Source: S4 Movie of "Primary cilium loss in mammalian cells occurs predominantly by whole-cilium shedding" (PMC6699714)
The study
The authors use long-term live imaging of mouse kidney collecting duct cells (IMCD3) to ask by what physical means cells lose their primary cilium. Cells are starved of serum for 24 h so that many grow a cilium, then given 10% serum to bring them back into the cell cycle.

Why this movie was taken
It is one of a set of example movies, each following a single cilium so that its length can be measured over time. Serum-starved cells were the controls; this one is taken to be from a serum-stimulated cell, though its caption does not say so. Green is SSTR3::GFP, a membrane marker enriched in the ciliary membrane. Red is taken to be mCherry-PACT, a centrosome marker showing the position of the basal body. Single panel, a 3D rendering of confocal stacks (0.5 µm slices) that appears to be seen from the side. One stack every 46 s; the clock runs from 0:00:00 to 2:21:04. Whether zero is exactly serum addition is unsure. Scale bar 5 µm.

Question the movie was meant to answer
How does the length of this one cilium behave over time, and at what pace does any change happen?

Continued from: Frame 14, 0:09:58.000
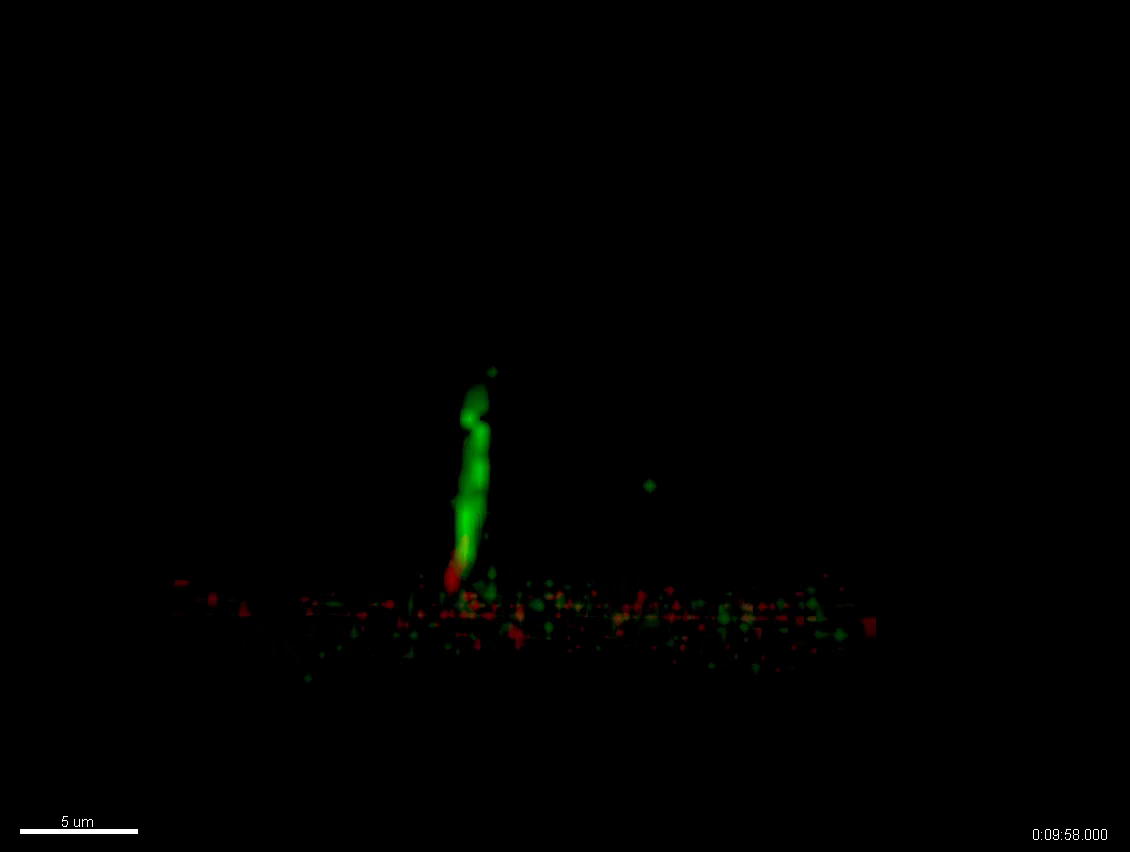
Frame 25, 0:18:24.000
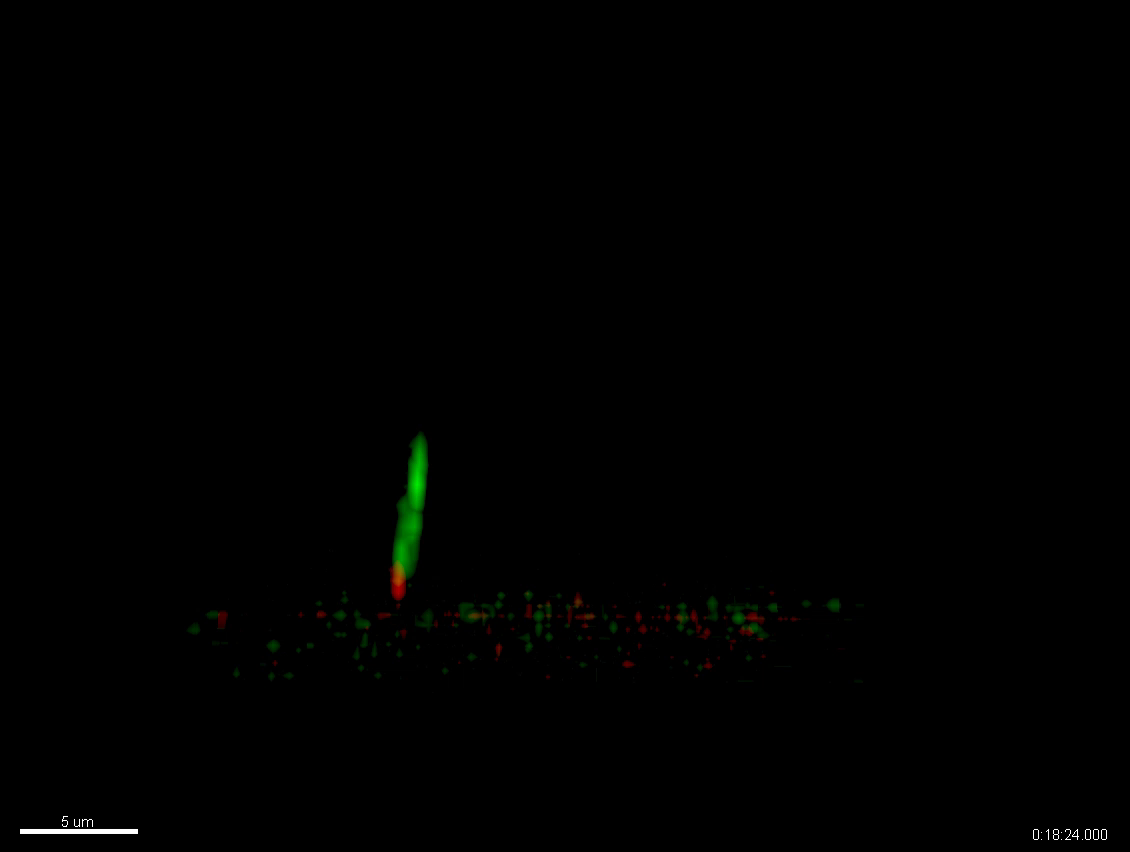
The cilium now appears to be losing length, the first shortening that is hard to explain by posture. The SSTR3-rich shaft measures about 6–6.5 µm, against 8 µm at ten minutes, and it stands nearly upright in both. Its tip has come down about 2 µm relative to the cell layer while the PACT-marked base has hardly moved, so a lean toward the viewer would have to be large and sustained. Most of the drop came by about 13 minutes, after which length hovered around 6–7 µm. This pace fits partial distal disassembly, followed by a pause or much slower loss, rather than release of the whole cilium.

The distal part was thin and beaded, and an SSTR3 particle lay just beyond the tip at 15.3 minutes. That could be a tip vesicle or a swaying tip, but the main shortening came before it. Underneath, axonemal microtubules are probably depolymerizing, perhaps with some membrane shed. PACT still meets the shaft's lower end, so anchorage probably persists.

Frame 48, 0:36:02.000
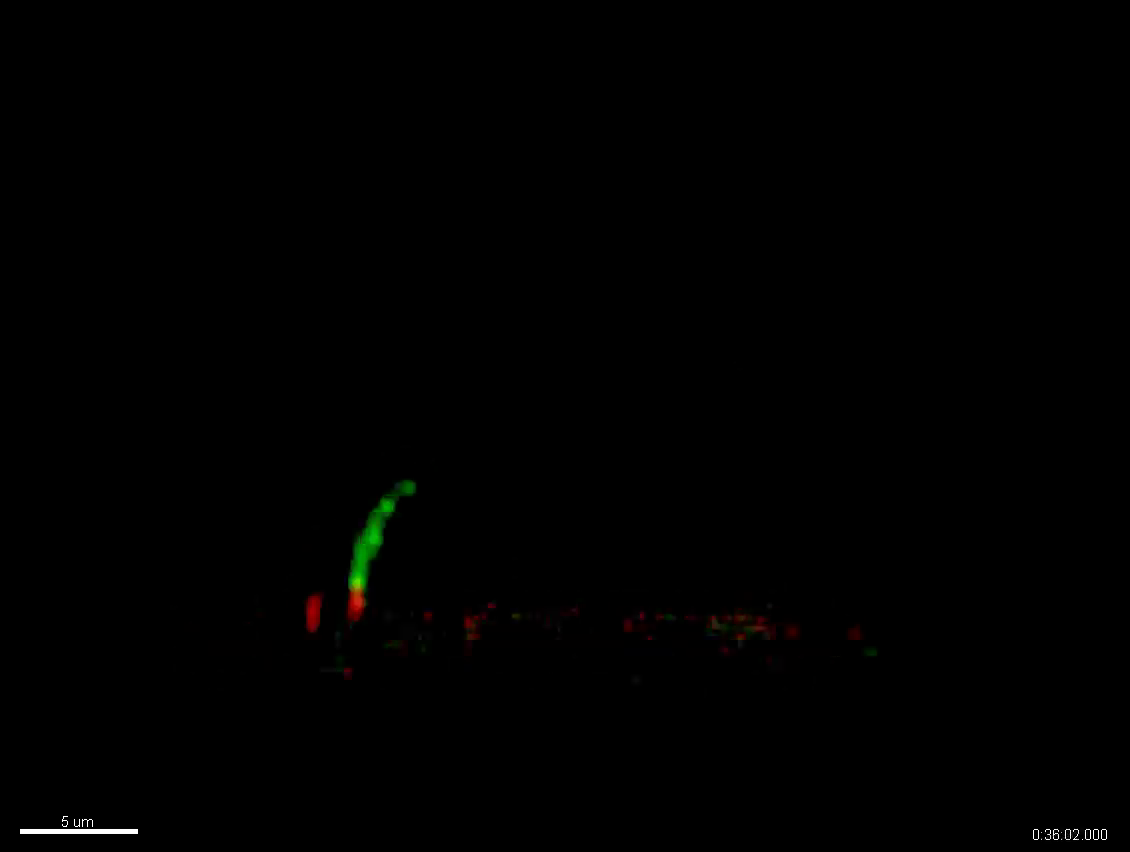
The cell is now holding its cilium near 6 µm, so disassembly has almost paused. Traced along its curve and including its thin, dim outer part, the SSTR3-rich shaft measures about 6 µm, against about 6.5 µm at 18 minutes. Most readings between lie at 5.5–6.5 µm, with nearly 7 µm at 20–21 minutes, so any net loss is about 0.5 µm or less, no more than the scatter. Tip assembly and removal are probably close to balance, although very slow distal depolymerization cannot be excluded.

At 25.3 and 26.8 minutes the cilium dropped into a broad mass only about 2–2.5 µm tall beside PACT, then stood at about 6 µm again 46 seconds later each time. An axoneme could not regrow that fast, so the flexible shaft probably bent over and recovered.

At 27.6 minutes an SSTR3 fragment lay just beyond the tip. It could be a shed membrane piece or a swaying tip caught between slices; it cannot be followed leaving.

PACT still joins the shaft's base, so anchorage persists. A second PACT body now lies about 2 µm away. It could be the daughter centriole resolved from the basal body, or another cell's centrosome drifting into place, so one frame cannot show centriole separation.

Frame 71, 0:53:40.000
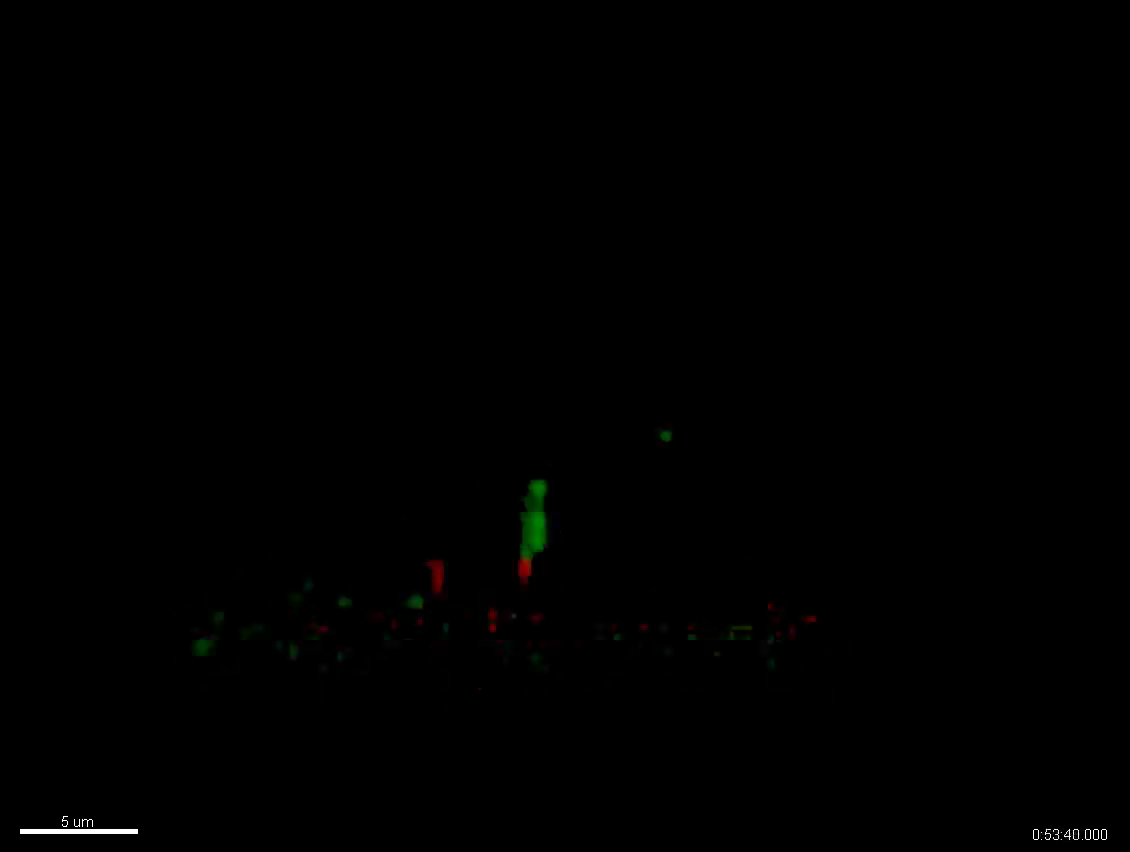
The cell has probably lost some more cilium since about 49 minutes, but less than the present reading suggests. The SSTR3-rich shaft usually traced at about 6–7 µm from 44.5 to 49 minutes, then mostly at about 5 µm from 50 to 52 minutes, and at about 4 µm now. Both markers are dimmer across the whole stack in the last two readings, so a faint tip has probably fallen below detection; at 52 minutes such a tip still carried the shaft to about 5 µm. Gradual distal depolymerization could account for a micrometre or so, but no rate can be trusted yet.

At 43–44 minutes the shaft leaned over as a short, broad mass, then stood up again within 46 seconds. At 47.5 minutes the distal 2–2.5 µm stood apart across a gap, but a continuous, kinked shaft of about 6.5 µm at 49 minutes shows that this piece was not shed. Sway between slices explains the gap. The SSTR3 particle now in the medium cannot be traced to the tip.

PACT remains at the shaft's foot, about 7 µm sideways from its place at 36 minutes and about 1.4 µm higher. It stood at least as high at 12–14 minutes, so the rise does not by itself mean that the cell is rounding; cell movement or drift could produce it. The second PACT body was not consistently nearby, so centriole separation remains unproven.

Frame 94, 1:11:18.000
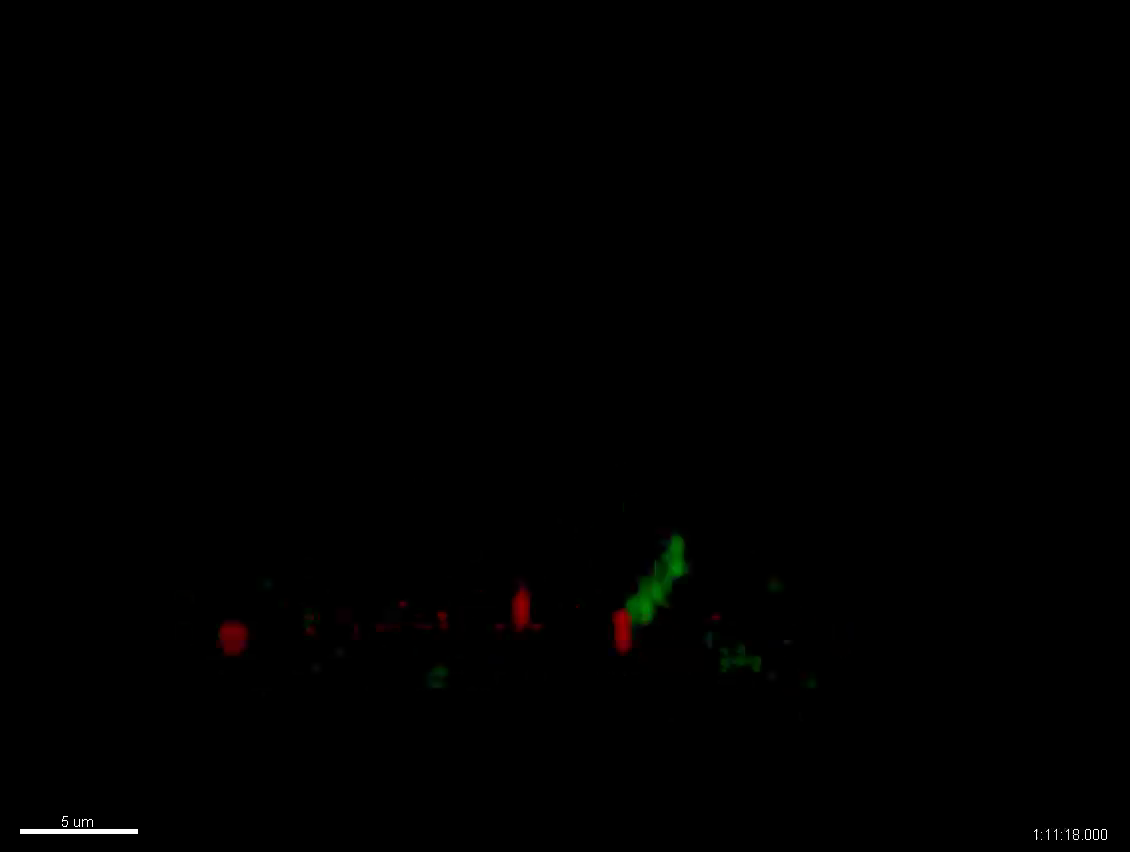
The cell still has a cilium of about 5 µm or more, and any disassembly over these 18 minutes is too slow to separate from posture. The SSTR3-rich shaft mostly measured about 4–5 µm between 55 and 63 minutes and only 3.5–4 µm from 64 to 68 minutes, when it was bent or leaning. At 70.5 minutes, however, it stood upright at about 6 µm including a small bead at its tip. It leans again now and reads about 4.7 µm. Regrowth of 2 µm in about two minutes is unlikely, so the short readings were probably foreshortened. Against the 6–7 µm seen at 45–49 minutes, net loss is at most about a micrometre.

The outer part was thin at 60 minutes and bent sharply sideways near 64–65 minutes, but stayed joined. Small membrane losses remain possible, though no piece is seen leaving.

PACT still meets the shaft's foot. The basal body has sunk more than 2 µm since 54 minutes and now lies among the basal puncta instead of above them, so the cell is flattening here or the sample is drifting along the imaging axis; nothing suggests rounding. PACT briefly looked paired near 59–60 minutes, perhaps two centrioles, but the split did not persist. Another body 4–5 µm away recurs intermittently, and its cell of origin is unclear.

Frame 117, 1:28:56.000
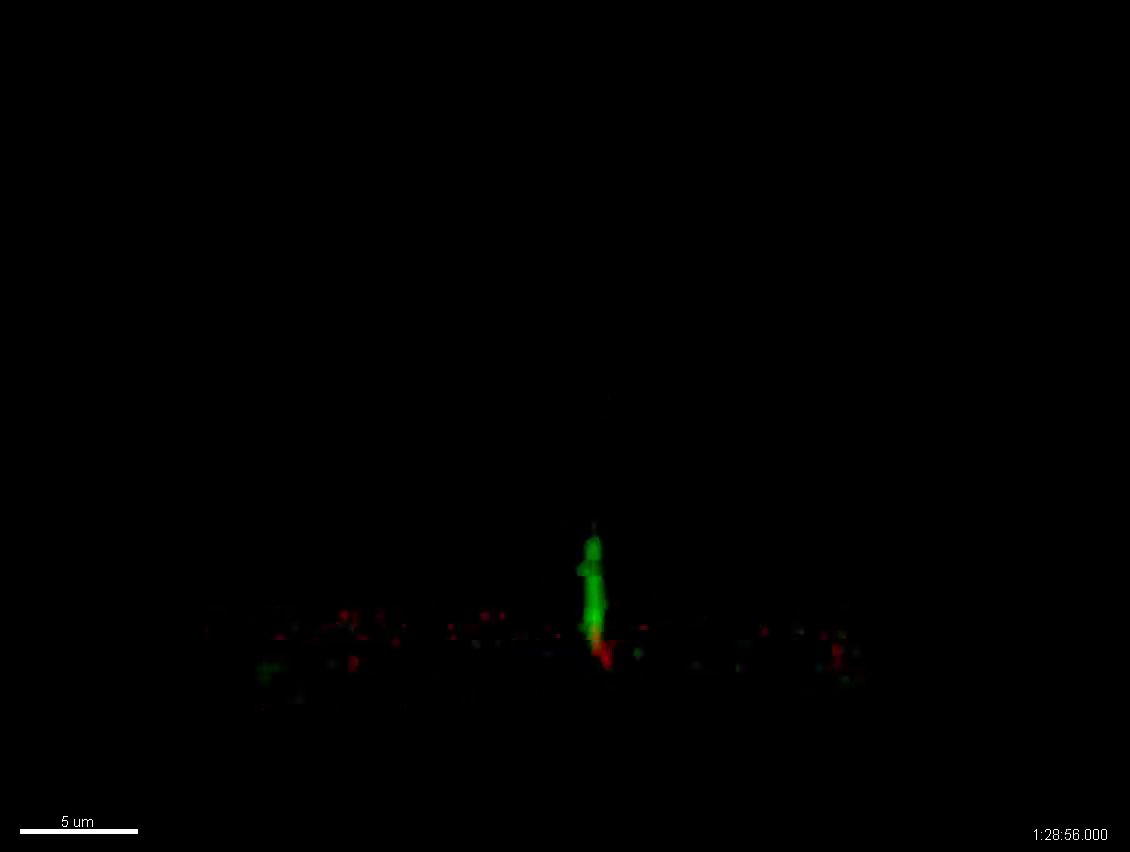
The cell is holding its cilium at about 5–6 µm over these 18 minutes, so disassembly has paused or is too slow to measure. The SSTR3-rich shaft is about 5 µm long and nearly upright now. It also traced at about 5 µm at 74 minutes and nearly 6 µm at 83 minutes, when it was straight and smooth. Any net loss since the 6–7 µm readings at 45–49 minutes is therefore about a micrometre or less.

The shaft twice looked only 2–3 µm long, folded and blurred for about three minutes around 77 minutes and dim near 86. It went from about 3 to 5.6 µm within 46 seconds after the first dip and recovered within about three minutes after the second. An axoneme is unlikely to regrow that fast, so bending or incomplete capture explains these dips better than collapse.

A tip bead stood apart at 80 minutes, yet the shaft was longer and continuous three minutes later. At 84.3 minutes a tip piece under 1 µm long again lay across a clear gap. Later readings are slightly shorter, so loss of that piece cannot be excluded, though it is not seen leaving and sway has made similar gaps before.

PACT still joins the shaft's foot, with a slanted tail that could include the second centriole. The basal body has sunk nearly another micrometre, which fits axial drift or cell flattening.

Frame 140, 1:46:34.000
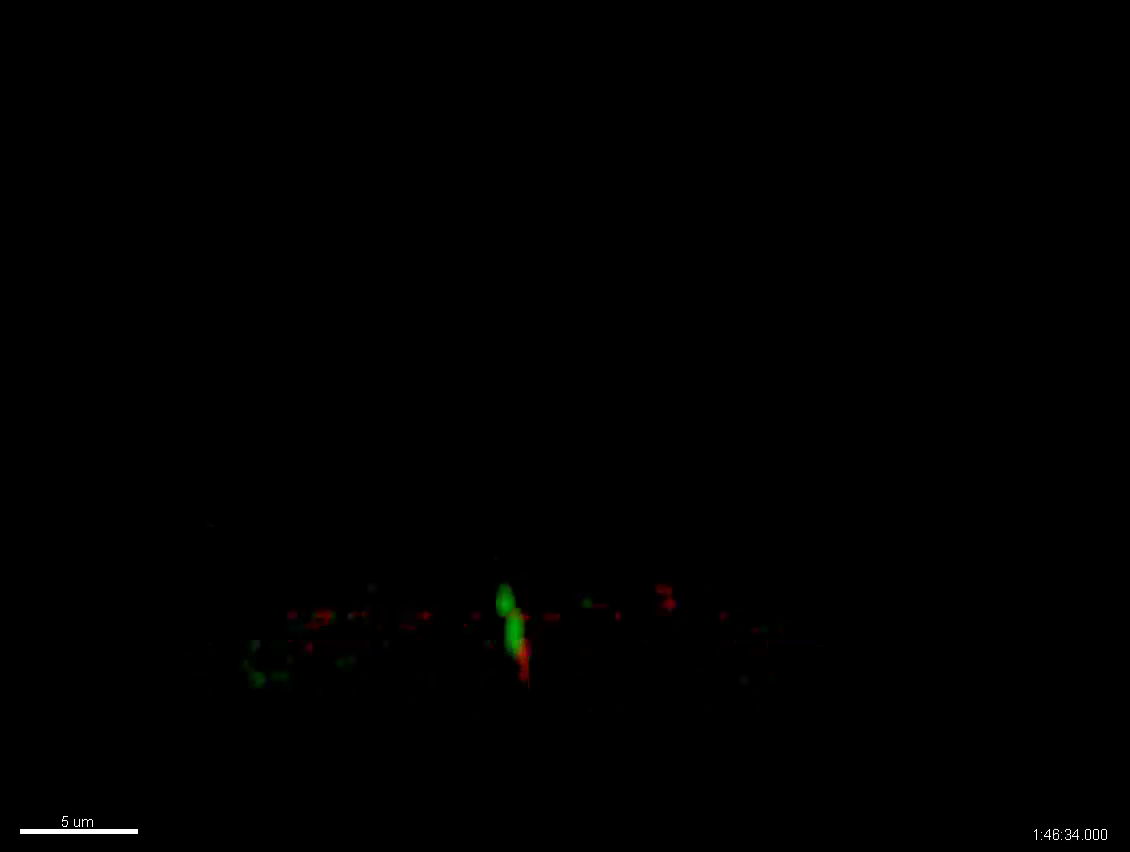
The cell is probably still taking its cilium down slowly, with no collapse. The SSTR3-rich shaft measures about 3–3.5 µm now, but it also looked that short at 92 minutes and then traced at about 4.5 µm at 98 minutes, so the present value alone cannot be trusted as new loss. More telling are the readings of about 4 µm at 100 and 103 minutes, when the shaft stood nearly upright. Against 4.5–5 µm earlier, they suggest roughly 0.5–1 µm lost, under 0.1 µm/min, as expected if tip microtubules are removed slightly faster than they are replaced.

The distal 1.5 µm is offset from the rest, as it was at 92 minutes before a continuous shaft reappeared. Sway between slices therefore remains likelier than a forming cut.

PACT still joins the shaft's foot, so anchorage probably persists. The PACT body now recurring 5–9 µm away keeps no fixed spacing from the base and probably belongs to another cell, so it does not show centriole separation.

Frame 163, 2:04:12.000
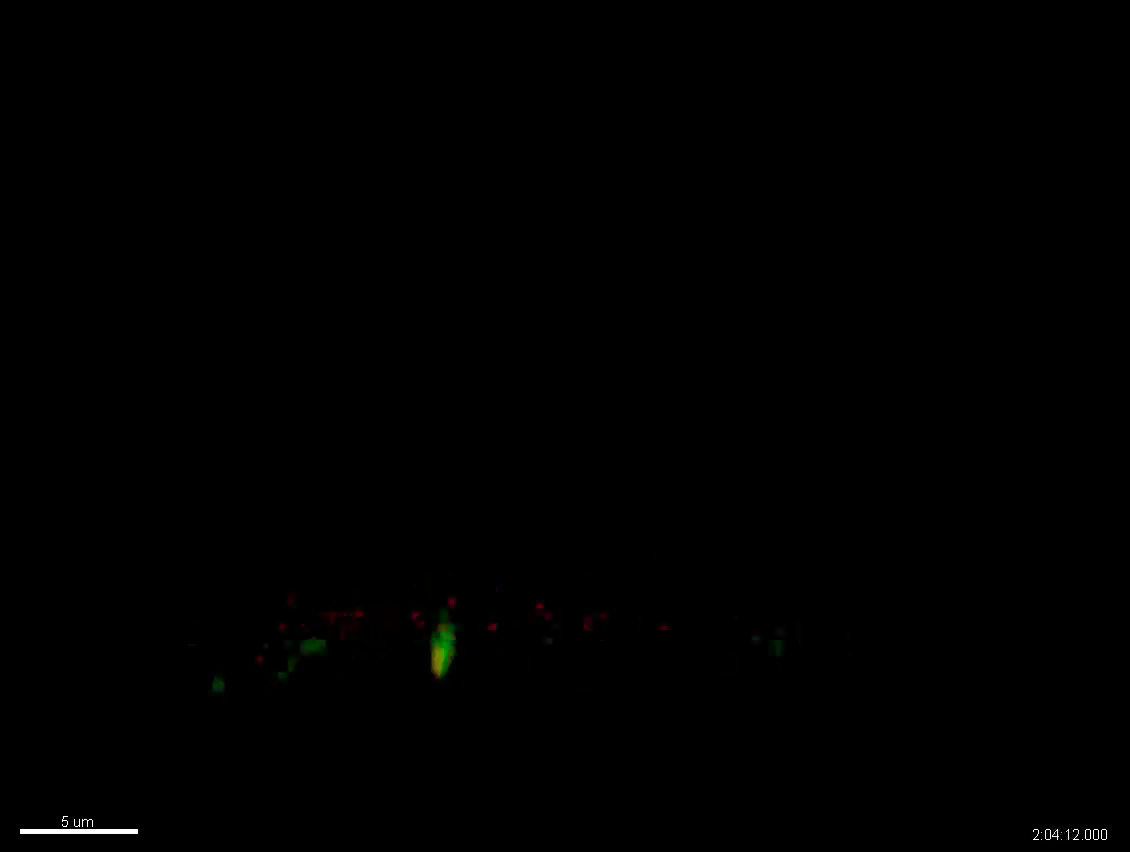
The cell probably still has about 3–4 µm of cilium, and the very short reading now comes mostly from posture. The SSTR3-rich shaft stood nearly upright at about 4 µm at 108 minutes, under two minutes after the short reading at 106, so that dip was not lasting loss. It then traced at roughly 3–3.5 µm from 110 to 122 minutes, upright at first and increasingly leaning after about 114 minutes. That leaves room for about 0.5 µm of slow tip loss, but a shaft leaning toward or away from the viewer would look just as short.

In the last 90 seconds its height fell from about 3 to 2 µm as it drew into a compact body over the base. A drop this quick, with the same kind of fold seen and reversed before, favors bending over tip depolymerization.

The offset distal piece seen at 106 minutes rejoined a continuous shaft by 108, so it had not been cut off. Small membrane losses at the tip remain possible.

PACT now overlaps much of the lower shaft instead of sitting at its foot. A lean toward the viewer could cause this and foreshorten the present reading, so withdrawal of the cilium into the cell cannot be inferred. The basal body probably remains attached.

